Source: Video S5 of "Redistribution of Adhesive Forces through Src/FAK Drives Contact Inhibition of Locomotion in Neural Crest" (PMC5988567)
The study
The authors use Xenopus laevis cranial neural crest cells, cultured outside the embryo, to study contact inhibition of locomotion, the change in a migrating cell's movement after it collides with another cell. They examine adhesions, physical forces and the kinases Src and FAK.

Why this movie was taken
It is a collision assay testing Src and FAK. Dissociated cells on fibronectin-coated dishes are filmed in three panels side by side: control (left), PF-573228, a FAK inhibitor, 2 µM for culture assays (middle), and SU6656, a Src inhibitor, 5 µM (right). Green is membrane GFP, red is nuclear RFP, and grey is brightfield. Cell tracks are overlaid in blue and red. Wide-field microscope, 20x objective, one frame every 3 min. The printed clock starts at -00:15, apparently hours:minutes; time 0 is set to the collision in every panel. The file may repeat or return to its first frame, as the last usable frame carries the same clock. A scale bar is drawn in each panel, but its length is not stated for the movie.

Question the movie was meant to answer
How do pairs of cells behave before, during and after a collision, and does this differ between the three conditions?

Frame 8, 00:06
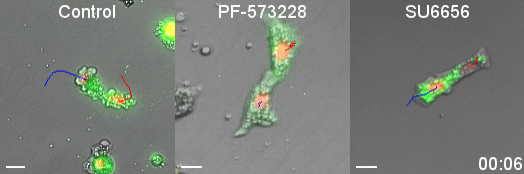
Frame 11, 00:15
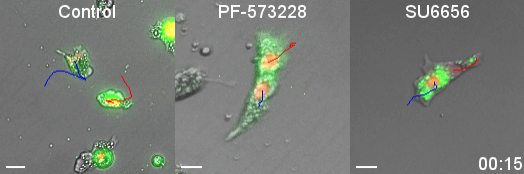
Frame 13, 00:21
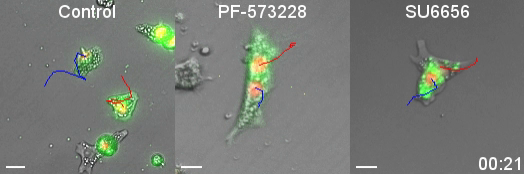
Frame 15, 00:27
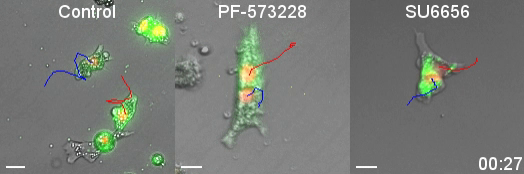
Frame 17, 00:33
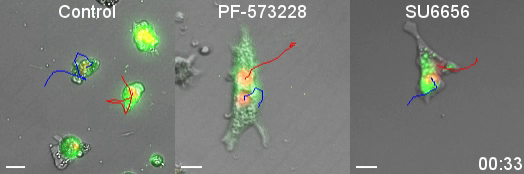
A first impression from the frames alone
The Src-inhibited pair turns as a doublet: one nucleus sweeps an arc around the other. After contact the upper nucleus lies beyond the junction along the original pair axis. It then moves inward, passes above the lower nucleus around 00:39-00:45, and slides to the lower nucleus's opposite flank by 01:00. The lower nucleus stays almost still. The line joining the nuclei therefore swings through well over a right angle in one direction. Joined pairs of other cell types are known to rotate when they cannot separate, so persistent motility may be converted into circling. Crawling over the partner would look similar from above. The overlap makes cell borders unclear.

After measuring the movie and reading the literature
Src-inhibited cell crawls around its collision partner
In the one filmed pair of neural crest cells in a Src inhibitor, the cells stayed together after colliding and one appeared to work its way around the edge of the other, turning the line between their nuclei by about 170 degrees in an hour, but the pair did not clearly turn as one body.

This rests on one pair. No junction marker, z-stack or set of further SU6656 pairs is available, so rotation, crawling around and a drug effect cannot be finally separated.

Two Xenopus neural crest cells that collide in the Src inhibitor SU6656 do not part, and within an hour the nucleus of one has gone round to the other side of its partner's. This is confirmed in the pixels. A two-nucleus fit gives a direction of 30-36 degrees for the first 21 minutes of contact, then a steady counter-clockwise change to 94 degrees at 45 min and 200 at 60 min, about 170 degrees net. Most of the authors' track points and the nuclear glow agree, with one noisy outlier. A fixed speck drifts under 2 pixels, and the file is the same 26 frames three times.

The proposed meaning, a doublet turning as a unit, is only partly supported. For 21 minutes the upper cell just draws straight in. From 30 to 60 min its nucleus travels about 32 pixels and the partner's about 5. By eye its path follows protrusions: one grows up-left while the old end shrinks, then that one shortens and another appears at lower left, and the body follows along the partner's flank. The likeliest account is a motile cell crawling around a mostly stationary partner to which it stays attached.

Two measurements do not favour that account. The partner's GFP mass shifts the same way around its nucleus, by 27 to 75 degrees depending on the index. The pair's outline axis ends where it began, which fits either no turn or a half turn. Some co-rotation therefore remains possible. Crawling over the partner is less likely, since the nuclei stay 11.6 pixels or more apart and the dim cell is seen at the side, but wide-field images cannot exclude overlap.

The link to Src is untested. The one FAK-inhibited pair stays joined and ends about 30 degrees away. The other movies opened have single cells or four-minute doublets, and single SU6656 cells also turn sharply.

The source paper reports lost separation with continuing protrusion. Fig. 6I appears to show this pair but stops at 30 min; turning is not described in what I read. The same laboratory had already written that colliding neural crest cells on flat substrates 'can rotate while in contact', and a collision model gives rotating pairs when adhesion is strong and contact repolarisation absent. What is left as new is one measured turn in one inhibited pair. Internuclear angles from the paper's 74 SU6656 and 127 PF-573228 collisions would show whether it is common.

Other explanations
1. Coordinated doublet rotation, both cells turning (about 22%). For: steady sense, about 170 deg, same-sense shift of the lower cell's GFP mass by 27-75 deg according to index, outline axis that could be read as a half turn. Against: very unequal displacement (5 against 32 px), two protrusion switches seen by eye, hardly any turn in the first 21 min of contact.

2. Crawling over or under the partner (about 10%). For: overlapping fluorescence at 18-48 min; wide-field imaging has no z. Against: fitted nuclei stay at least 11.6 px apart and the dim cell's edge is seen outside the bright cell. Partial overlap of cell bodies is not excluded.

3. Nucleus drifting inside a still cell (about 2%). Against: the old end retracts, new protrusions form, granules and outline move with the nucleus.

4. Tracking, drift or loop artefact (about 1%). Against: independent fit, most of the authors' tips, a fixed speck.

Separate question, the drug link: chance suffices. A cell turning by itself while stuck gives one sense of turn in one hour. Single SU6656 cells in Video S6 also turn sharply (by eye). An attached neighbouring pair in the CONTROL panel also changes relative position widely (by eye, not measured; its green member is round).

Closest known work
Nearest: PMC3773336 (opened by passages), Scarpa 2013, same laboratory and cells: colliding Xenopus neural crest cells on 2D 'can rotate while in contact', with a tracked example (Fig. 3a-b, legend read, image not seen); adhesion and walk-past are named as non-CIL outcomes. Same: rotation during contact in this cell type. Differs: no Src inhibitor in the passages read, both cells repolarise, no internuclear angle in the passages read. Left as new: one measured turn of about 170 deg in one SU6656 pair that had not separated by 60 min.

PMC5161303 (opened by passages), Kulawiak 2016: model in which strong adhesion with contact repolarisation at zero gives persistently rotating pairs or repeated walk-past; cites neural crest data of about 25% stick and 2% walk past. Differs: simulation on stripes, no Src.

PMC10259515 (opened by passages): zebrafish hair-cell pairs turn up to 180 deg; reviews in vitro pair rotation and its conditions (motility, adhesion, confinement). Differs: in vivo epithelium, turn around the pair's centre.

PMC4552721 (word search only, no match) and PMC4761371 (word search only, no rotation passage).

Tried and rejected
A first script for the lower cell's GFP direction used the whole image width and gave meaningless lengths; rerun with a crop. Automatic extraction of track tips was noisy and has one clear outlier at 42 min, so it is only a check. Debris centroids in a check were unreliable and were replaced by those in a check. The outline axis cannot decide rotation: it is modulo 180 deg and weak at low eccentricity. The round-cell pair in the control panel was viewed but not measured. Searches for Src-inhibited rotating pairs found none.

